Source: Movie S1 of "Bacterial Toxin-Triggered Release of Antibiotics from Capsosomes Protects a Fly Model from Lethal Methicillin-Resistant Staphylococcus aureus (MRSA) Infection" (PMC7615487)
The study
The authors build capsosomes, silica microparticles coated with alternating layers of polymer and drug-loaded liposomes, and test them against methicillin-resistant Staphylococcus aureus in culture and in adult Drosophila melanogaster injected with bacteria and capsosomes together.

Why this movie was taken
It is an example of the fly injection procedure. A model blue dye is injected in place of the test samples so the liquid can be seen; no bacteria or capsosomes are stated to be present. It is a single colour view of whole flies, with no fluorescent marker. In the paper's experiments the flies were w1118 males, 5-10 days old, injected with 50 nL each from a pulled-glass capillary needle driven by a Picospritzer (typically 30 psi, 16-25 ms pulses); whether this clip used exactly these flies and settings is not stated. Frame interval and scale are not given; about half of the file's frames are duplicates.

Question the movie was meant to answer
How is a fly injected, where on the body does the needle enter, and where is the dye seen afterwards?

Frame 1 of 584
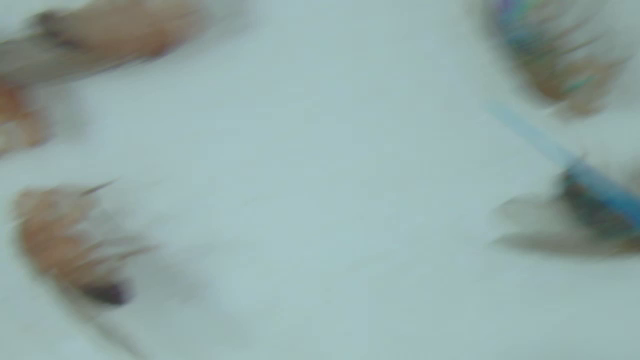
The system is the adult fruit fly, whose open circulation makes a small injection body-wide. A stiff, waxy cuticle encloses the haemocoel, a cavity where haemolymph directly bathes gut, fat body, muscle and nerve cord. The dorsal vessel, a tubular heart along the back, pumps haemolymph toward the head, and body movements help stir it. A needle through the cuticle therefore bypasses the gut and delivers its load straight to the tissues and to the haemocytes, the phagocytic blood cells that meet bacteria or particles in the real experiments. The wound itself normally clots and melanises. Here a dye stands in for the sample, so it can report where liquid enters and how far it spreads, but nothing about infection or drug action.

Several flies lie scattered on a pale surface, with legs bunched and wings trailing; they are probably anaesthetised, likely with CO2, though one blurred frame cannot prove immobility. The dark abdomen tip of one fly fits a male. The dye-filled capillary crosses over or beside another fly, but its tapered end lies in open space, so no cuticle is visibly pierced. A neighbouring fly has a dye-like tint, which could be an earlier injection or wing iridescence.

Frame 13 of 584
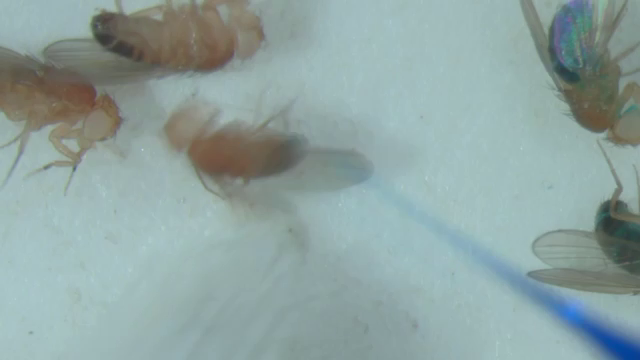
The flies are behaving as fully anaesthetised animals. The male near the needle holds the same folded-leg posture until it is abruptly shifted and turned, so that its abdomen and wings now face the capillary. This is probably passive: a soft, out-of-focus object, perhaps a brush or fingertip, appears beside it as it moves, and its legs show no clear stepping or righting. The needle reaches only the wing tip in this view, so no injection is visible yet.

The pale eyes fit w1118, whose loss of the White transporter keeps pigment precursors out of the eye's pigment cells. The dark posterior abdomen is normal male cuticle pigment, not dye.

Both flies on the needle's side have blue-green abdomens, and one also has a tinted thorax and a trace near the head, unlike the tan flies opposite. Iridescence explains only the wing sheen, so they were probably injected earlier, with dye carried through the haemolymph, although their entry sites were not seen.

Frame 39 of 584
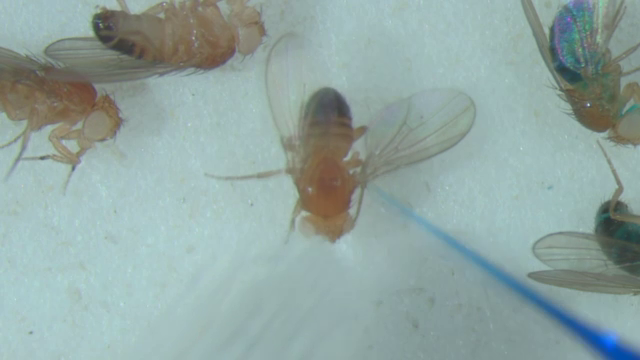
The anaesthetised male is now positioned with its left thoracic flank toward the needle, probably to expose the injection site. He first lies back-up with wings spread, legs and wings holding the same pose. The soft tool then meets his head and the whole body swings round as a unit. With no visible righting or leg resistance, the turn is best read as passive, consistent with suppressed motor control.

The capillary tip ends beside the side of the thorax, near the wing base. Haemolymph bathes the large flight muscles beneath this cuticle and communicates with the abdomen, so liquid delivered here could spread through the body. Neither indentation nor thoracic dye is visible, so penetration is not established.

This apparently uninjected male also shows an iridescent patch over his abdomen, which fades as he turns. That fits thin-film interference in the wing, so similar sheen on the neighbour is not evidence of dye; its tinted thorax remains better evidence.

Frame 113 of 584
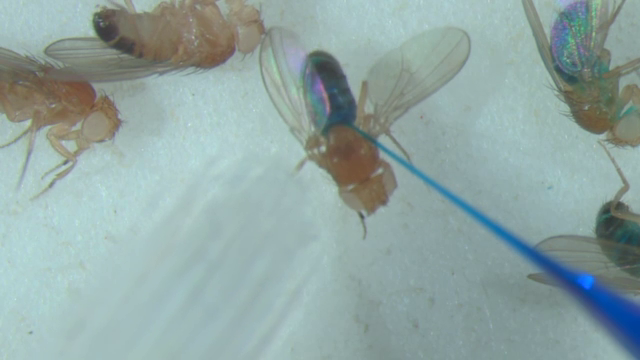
The male has now been injected: dye floods his abdominal haemocoel from a needle lodged at the rear side of the thorax, near its junction with the abdomen. The brush presses him onto the tip, then withdraws while the needle stays in place and the tan abdominal bands remain unchanged. Penetration therefore probably precedes delivery. The bands then disappear under dye between one frame and the next, along the whole abdomen, with his pose almost unchanged.

Filling this abrupt fits pressure-driven bulk flow through open haemolymph spaces, rather than diffusion or pumping by the heart. The broad fill also argues against dye confined to the gut. A typical 50 nL dose would probably be a large fraction of a fly's haemolymph.

The thorax dulls from red toward brown in the same frame, losing about a tenth of its red light but little green or blue. A little dye is therefore probably present there, largely hidden by flight muscle and tanned cuticle. The head has not visibly changed. The needle comes from the head side with its tip directed rearward, which may favour the abdomen; packed flight muscle could also slow forward flow. The exact cuticle plate entered is unresolved.

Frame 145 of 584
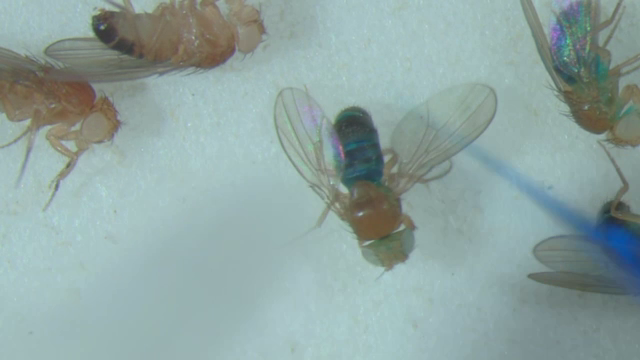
Dye has now reached the head, so the injected liquid has spread from abdomen to head. The male's head still looks tan when the brush first covers it, and is green when it reappears about seven frames later, with the needle still lodged and the brush pressing on him. He is then freed from the withdrawn needle, with no obvious droplet at the wound.

Haemolymph spaces run from abdomen through thorax to head. The head greened as a separate, later step, some fifteen frames after the abdomen filled, so a further pressure pulse or squeezing by the brush probably drove liquid forward. The frames cannot separate these because the brush hides the change itself. The dorsal vessel, whose aorta empties into the head, could contribute, but no heartbeat is visible. Diffusion alone would be too slow if the movie runs near real time.

The back of the thorax remains orange-brown, with only a faint green margin beside the needle's side, although dye must have passed through. This fits dense flight muscle and tanned cuticle hiding it. In w1118 the eyes lack screening pigment, so dye behind or around the retina shows easily. The abdomen stays filled, with its segments showing as alternating darker and bluer bands where pigmented cuticle masks the dye to different degrees.

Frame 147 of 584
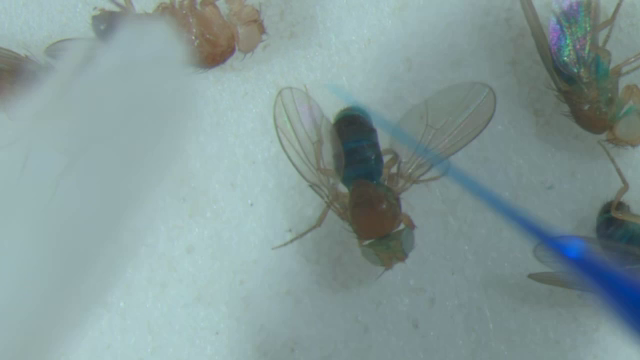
The injected male keeps the dye he received: his abdomen remains filled and his head and eyes stay green with the needle out, and no droplet or stain appears beside him. The puncture is therefore not visibly leaking, probably because elastic cuticle and soft tissue close around a fine hole. Clotting and melanisation would normally reinforce that seal, but neither is resolved here, and a small leak under the body could be missed.

He lies in the same pose, wings spread. One leg looks longer, but the blurred brush partly veiled it before, so this is not evidence of recovery from anaesthesia. The slightly darker thorax and abdomen are shading, not further dye spread.

The capillary now crosses over his hind abdomen and its tip lies beyond his body, so this is not a second injection. The brush moves over the undyed flies, whose tan bodies are the uninjected comparison, probably to fetch the next one.

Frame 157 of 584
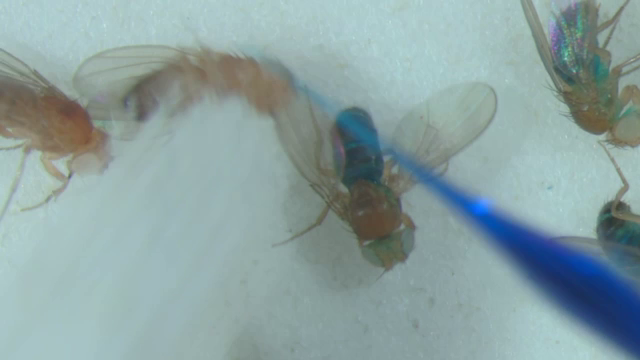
A second, still undyed fly is being brought to the needle, as the last note guessed. The brush draws it head-first until the out-of-focus capillary overlaps its front end in this view, and a third tan fly is shifted along behind it. Both move only while the brush does and show no visible righting or stepping, which fits continued anaesthesia. The dark abdomen tip of the second fly suggests another male.

He has probably not been injected yet. His body stays tan, whereas the first male's abdomen filled abruptly. The bluish tint near his front end is best explained by the dye-filled glass lying above or beside him, and brush and motion blur hide whether the cuticle is touched at all.

The first male keeps his dyed abdomen and green head and eyes, with no visible leak or further spread, so the dye remains in his haemocoel. His abdomen looks bluer only where the advancing capillary crosses above it.

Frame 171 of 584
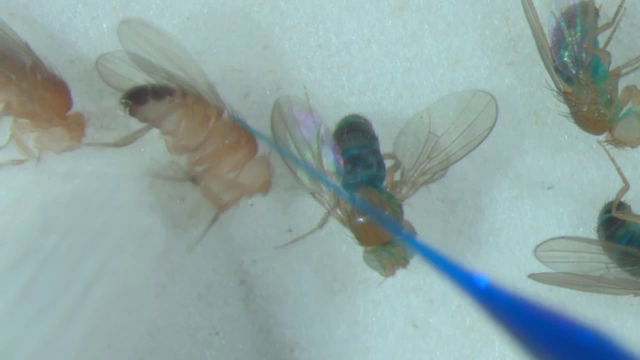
The second male is being turned so that his upper flank, near the wing base and the junction of thorax and abdomen, faces the needle. This is close to where the first male's needle was lodged, which suggests a chosen entry region that avoids the head and opens into continuous haemolymph spaces. The capillary first passes over or alongside his body with its tip beyond his back, so it is not yet at any entry site.

As the capillary then draws back, he swings and tilts under the brush, his wings parting and his abdomen and legs coming into view. This looks passive, with no clear righting. The tip now ends at his body edge, but his thorax and abdomen remain tan, so dye has not visibly entered and penetration is unproven.

The first male keeps his dyed abdomen and head, with no visible leak, though the capillary over his thorax prevents judging new dye there.

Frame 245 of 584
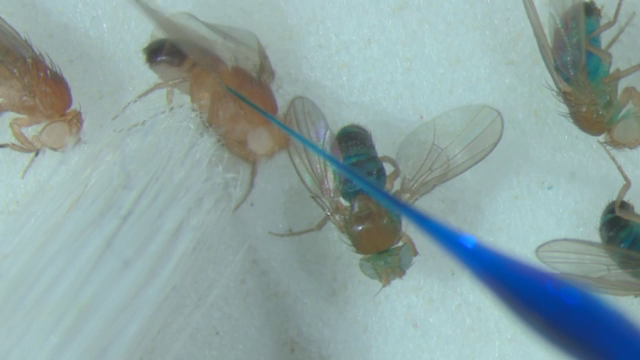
The second male now lies on his left side with his right flank exposed, and the needle tip settles over the rear side of his thorax, just below the wing base. As the brush turns and braces him from beneath, the tip keeps returning to this region, supporting it as the intended entry site. Thin, flexible membranes between the pleural plates here could be easier to pierce than the plates themselves, and the brush probably provides the counterforce needed to puncture springy cuticle. His legs and wings shift with brush contact, without clear righting.

He has not visibly received dye: his abdominal bands stay tan and his unpigmented eye pale, unlike the first male's filled abdomen and green eyes. No dent is resolved, so the tip could be resting on the cuticle or already through it, with no pressure pulse delivered.

The first male's back stays orange-brown, but green now shows along the rear side of his thorax, consistent with dye in spaces beside the muscle. The earlier-injected neighbour, never touched by the brush, slowly turns its abdomen until more of its vividly dyed belly shows. This confirms abdominal dye beneath the wing sheen. The turn could be passive settling or weak muscle activity, so complete paralysis should not be assumed for every fly.

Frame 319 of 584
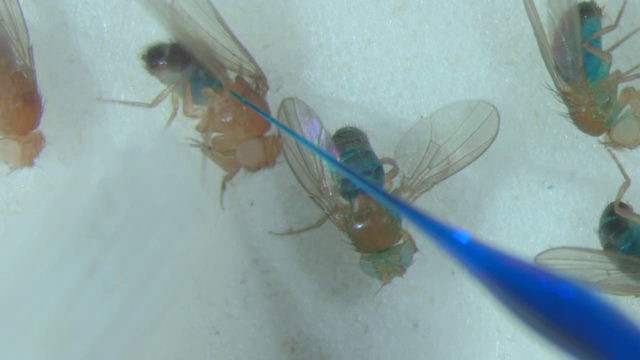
The second male has now been injected, and his dye appears first in the part of the abdomen closest to the needle. The brush repeatedly presses and braces him against the tip while his abdominal bands stay tan. As it pulls back, he rolls slightly, probably passively, exposing more of his legs and underside. A small green spot then shows ahead of the visible glass, at the waist, for about ten frames before filling. It may be the hidden tip or a little escaped dye seen through cuticle, which would mean he was already pierced.

The front of his abdomen then turns blue between one frame and the next, with the brush clear of him. As with the first male, penetration probably came before the pressure pulse, with the delay spent getting through springy cuticle.

Dye delivered at the rear thorax but showing in the abdomen supports flow through the waist into a roomier haemocoel under thin, pale belly cuticle. The tip is aimed rearward and may lie close to the waist, which would help. The underside near his abdomen tip is still pale, so this frame catches filling in progress; the dark tip itself is pigment and could hide dye. His eye and head remain undyed, so forward spread is not yet visible.

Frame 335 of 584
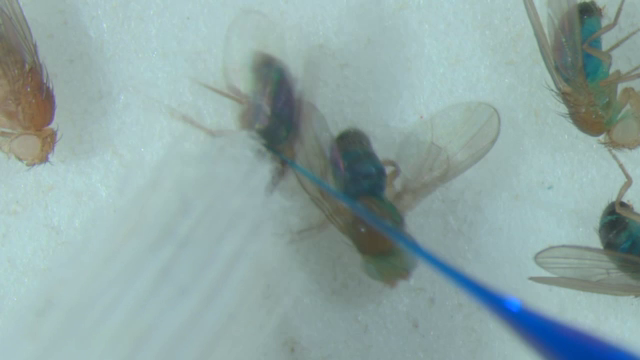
Dye now fills the second male's whole visible abdomen, resolving the incomplete filling seen before. The front advances to the pale underside near his tip within about two frames, before the brush returns, and then stops changing. This front-to-back sweep fits a single pressure-driven pulse through open haemolymph spaces rather than squeezing by the brush. His head and pale eye remain undyed while still in view; the brush then hides them, so later forward spread cannot be judged.

The brush next covers his front end, and his body swings and is carried along with the retreating capillary, its tip still at his waist-side thorax. This shared movement suggests that elastic cuticle and tissue grip the lodged glass, and that the brush is probably holding him back to free it. His release is not yet visible.

As the capillary shifts, more of the first male's greenish rear thorax is uncovered. This may be dye in haemolymph spaces less covered by flight muscle, although blur and the overlying needle leave that uncertain.

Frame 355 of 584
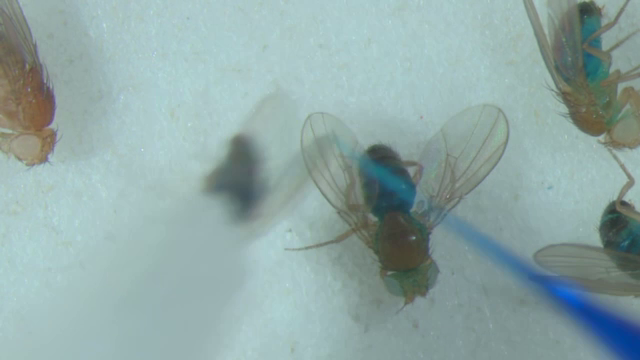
The second male has come off the needle with his dye still inside. The brush holds his front end while the capillary draws back, and its tip comes clear of him. This supports the earlier idea that the brush provides the counterforce against tissue gripping the glass. Just before release his belly is vivid blue through thin, pale cuticle, while his thorax stays reddish-brown although the tip is lodged there, again consistent with flight muscle and tanned cuticle hiding dye. His visible legs look tan, so little dye has visibly entered their narrow haemolymph spaces.

He then moves away with the brush, passively. Brush and blur hide his wound and head, so neither leakage nor forward spread can be judged, and his darker abdomen is not evidence of more dye.

With the capillary off his thorax, the first male shows an orange-brown back with greenish margins, strengthening the case for thoracic dye in spaces beside the muscle. His head stays green and his abdomen filled, with no visible leak.

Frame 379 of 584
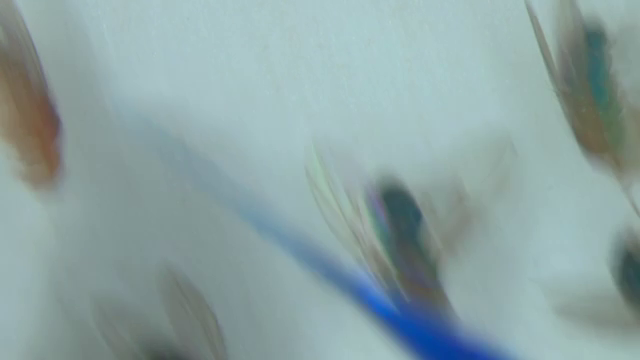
The second male now rests free of the needle, lying back-up with wings parted, and keeps that pose once the brush leaves, as a still-anaesthetised fly would. His abdomen looks dark rather than vivid blue, probably because the pigmented dorsal plates now face us and mask dye that showed clearly through his pale belly. No stain appears beside his visible parts, so there is no sign of a large leak, but his thorax, wound and head lie out of view, leaving sealing and forward spread unresolved.

The first male still has his filled abdomen and green head until the dye-filled capillary, extending over him, hides the head; its tip lies beyond his body, so he is not being reinjected. The undyed fly nearest the tip stays tan, so no third injection is visible. In the final blur, all the flies shift together, which fits their support or the camera moving rather than awakening.

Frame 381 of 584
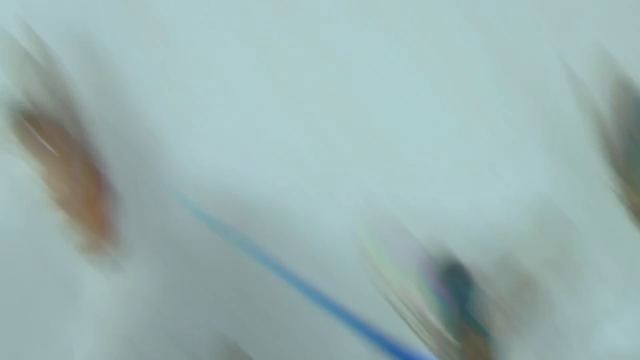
The flies show no physiological change here: they hold their poses while the view travels toward undyed animals, probably to bring up the next one for injection. The capillary shifts in the same direction as the flies and by a broadly similar distance. This narrows the last note's reading to movement of the camera or view, since moving the support alone would not carry a separately held needle with it.

The second male passes almost out of sight, so whether his wound sealed or dye reached his head stays unresolved. The first male's abdomen remains dark blue-green, with no stain beside it, so the dye is still retained in his haemocoel; his head has left the view.

More of the undyed fly beyond the tip is now exposed, and its thorax and front abdomen look tan-orange; its hind abdomen is too blurred to judge. The tip still ends in open space short of it, so no third injection has begun.

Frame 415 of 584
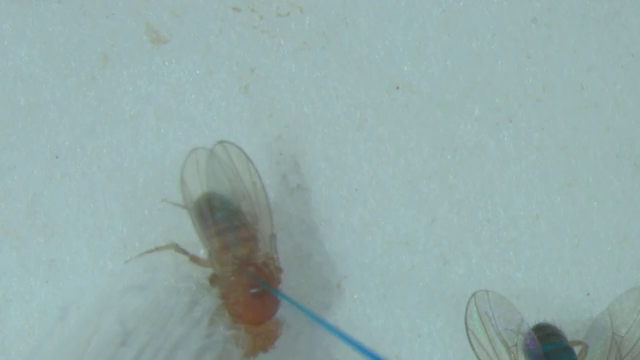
A third male is being prepared for injection, and his unpierced body gives a clear uninjected baseline. His eye and thin belly cuticle are pale, so dye should show there readily. His black abdomen tip is male pigment, not dye.

He first lies on his left side, legs extended and still. As the brush covers his head and legs, the capillary passes over his body with its tip beyond his thorax, so it is not entering the abdomen. The brush then rolls him back-up, turning his left flank toward the needle, and the tip now ends over the rear part of his thorax. This third use of that region strengthens the case for a deliberate entry site.

He probably has no dye yet: his front abdominal bands, where the second male's dye appeared first, stay tan. The grey-green hind abdomen is best read as dark pigment seen through overlapping wings. Whether the tip rests above, on or through the cuticle is unresolved.

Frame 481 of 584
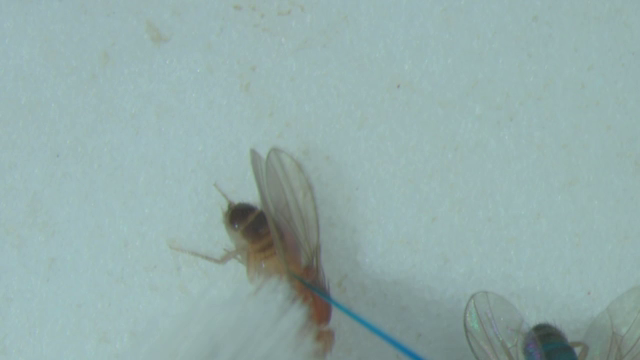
The third male is being turned and braced for puncture, but has not visibly received dye. As the brush pushes under his thorax, he rolls from back-up onto his left side, with belly and legs toward the brush. The needle reaches across his back and its tip stays over the rear thorax, just below the wing base. The exposed target is now his right flank, as in the second male.

The brush then covers more of his thorax and legs, probably supplying counterforce against springy cuticle. His legs and wings shift with it, without clear righting. Whether the tip has pierced him is unresolved.

His hind abdomen, grey-green through the wings, is glossy black once uncovered, confirming male pigment. The pale belly, tan front bands and pale line between two dark plates would show dye readily, yet stay unstained, unlike the injected neighbour's blue-green abdomen. This fits the earlier pattern of a long positioning phase before abrupt filling.

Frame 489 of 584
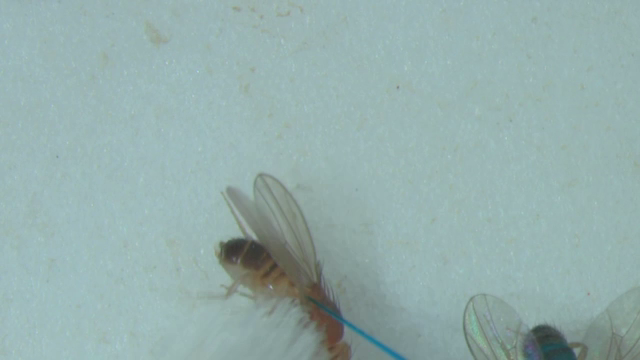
The third male is still in the puncture phase, with no visible delivery of dye. The brush pushes his abdomen round toward the line of his thorax, bringing his right flank into clearer profile, with the back bristles along one edge and the pale belly facing the brush. His wings fold together and then part as he is moved, without clear righting, which fits passive handling under anaesthesia.

The needle tip stays over the rear thorax below the wing base, and late in the turn thorax and needle shift together. That could mean the cuticle now grips the glass, but the brush moves too, so penetration remains probable at most. The greenish tip could be dye seen through cuticle or simply the fine glass against orange thorax.

His front bands and belly remain tan and pale, right beside the waist where the second male's dye first appeared. This suggests no pressure pulse has yet driven liquid into his abdomen, since mechanical loading alone has not stained it.

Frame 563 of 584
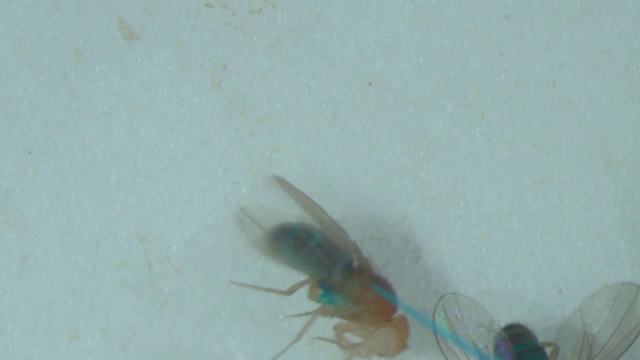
The third male has now been injected and freed: his abdominal haemocoel fills with dye while the needle tip sits at the rear thorax below the wing base. His bands and pale belly stay tan through further bracing by the brush. The belly then turns blue from waist to near the tip between one frame and the next, and the abdomen lengthens slightly, by roughly 7% from needle to tip. This third abrupt filling, with slight swelling, keeps pressure-driven flow into the open haemolymph space as the best explanation. The black tip stays dark because pigment masks dye.

The brush then covers his thorax and he swings with it, passively. About thirty frames after filling, the capillary tip stands clear in open space, with no droplet on him. The glass that later crosses his thorax is out of focus above him, not lodged.

His exposed head and pale eye remain tan, although the first male's head was green within about fifteen frames of filling. Filling the abdomen therefore does not by itself carry visible dye forward. The thorax stays mostly orange-brown. A vivid blue patch near the hind-leg base, which first appears as dye at the waist during filling, is probably dye under thin cuticle, though a small surface leak is possible.

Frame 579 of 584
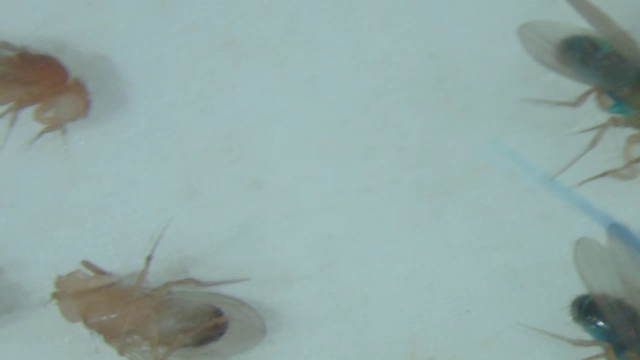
The third male lies free and keeps his dye. The out-of-focus capillary passes above his thorax and slides off within a few frames, with no brush touching him and no movement of his body, as expected if it is no longer lodged. His hind leg, wings and body hold the same pose, consistent with continued anaesthesia.

His abdomen stays dark blue-green. The vivid patch at the hind-leg base and waist does not visibly grow or mark the paper, which favours dye beneath thin cuticle over a leak, although a small surface film remains possible. With no glass over it, his lower thoracic flank looks greenish, so some dye probably lies in haemolymph spaces around the leg muscles. His head is still tan when last seen, about fifty frames after filling, so this dose has not visibly spread forward.

The view then travels to undyed flies, including a male with a pale body and black abdomen tip. The blurred capillary ends in open space, so no fourth injection has begun. Another injected fly comes into view beside the needle, about where the second male was left, and so is probably him; his belly is still blue.

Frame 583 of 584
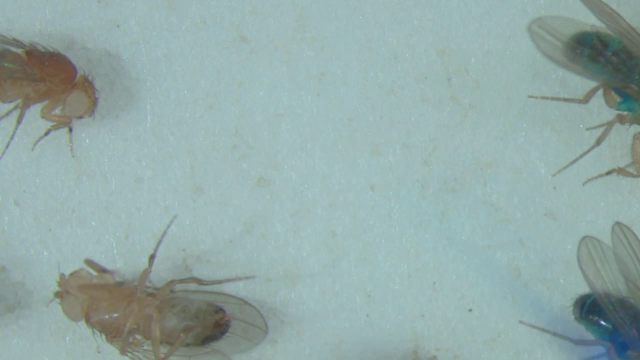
The system shows no new physiological change in these last frames: injected and undyed flies alike hold their poses, consistent with anaesthesia lasting through the clip, though recovery is never tested. The capillary goes further out of focus and fades, probably lifting away from the flies, so no fourth injection begins.

As the view settles, the third male's abdomen shows blue-green between dark plates, while his visible legs stay tan. The vivid patch at his hind-leg base does not spread and no stain appears on the paper, so the dye is still retained. The stronger blue over and beside the other injected fly, probably the second male, is the defocused capillary, not leakage or further spread.

Undyed animals keep pale eyes and tan bodies, one with a naturally reddish-brown thorax, which is why thoracic dye is hard to see. Three flies visibly filled from the rear thorax, but only the first was seen to gain dye in the head. Later circulation, wound closure and survival remain untested here.

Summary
The adult fly's open haemocoel lets one puncture load much of the body. Frame interval is not given, so times are frame numbers. The handled flies stay passive, as if anaesthetised; an untouched, earlier-injected neighbour slowly turns its dyed belly into view, by settling or weak muscle activity. The brush turns and braces each of three males against the needle, probably supplying counterforce against springy cuticle. The first male's abdomen fills between 112 and 113; his head, tan until the brush covers it at about 121, is green by 128. The second fills front-to-back from 319 to 321 and is free by about 353. The third is positioned from about 415, fills between 524 and 525 and is off the needle by about 558. Each abdomen fills within one to three frames after long positioning, which fits pressure-driven bulk flow better than diffusion or heart pumping. The thorax looks mostly orange-brown, probably because flight muscle and tanned cuticle hide dye; the first male's loses about a tenth of its red light as his abdomen fills. Dye remains inside through frame 583, with no obvious stain on the paper.

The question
The movie answers this partly: handling and dye destination are clear, but the exact puncture is not. An immobile fly is rolled and braced with a brush against a dye-filled capillary, injected, then separated from it. The needle comes from the head side, aimed rearward, and enters at the side of the rear thorax, below the wing base and near the waist (113, 319, 525); the cuticle plate or membrane pierced is unresolved. Dye is then seen throughout the abdomen in all three males (113, 321, 525), in the first male's head and eyes (128–145), and as greenish thoracic margins in the first and third. Legs remain tan.

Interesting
First, only the first male visibly gained head dye, within about fifteen frames of abdominal filling. The third's head stayed tan for about fifty frames, and the second's became hidden. Waiting time alone therefore does not explain it; a second pulse, needle depth or brush squeezing could. I am confident of the difference, not its cause. Metered doses with high-speed and heartbeat imaging, with and without brush contact, would test this.

Second, thoracic entry yields near-instant abdominal filling, seen front-to-back in the second male, and the third's abdomen lengthens slightly. The waist may offer little resistance, exposing abdominal fat body and haemocytes early, or the rearward-aimed tip may lie near the waist. I am fairly confident of the flow, but masked thoracic dye prevents comparing amounts, and particles may travel differently from dye. Reversing the needle angle, and co-injecting fluorescent dye and capsosomes before sectioning, would show this.

Third, punctures show no obvious leak despite probable large loading. Elastic closure could seal them before clotting, but hidden surfaces, small losses and the third male's blue patch at the hind-leg base make this tentative. Fluorescent blotting and dye recovery, comparing wild-type with clotting-deficient flies, would separate these mechanisms.

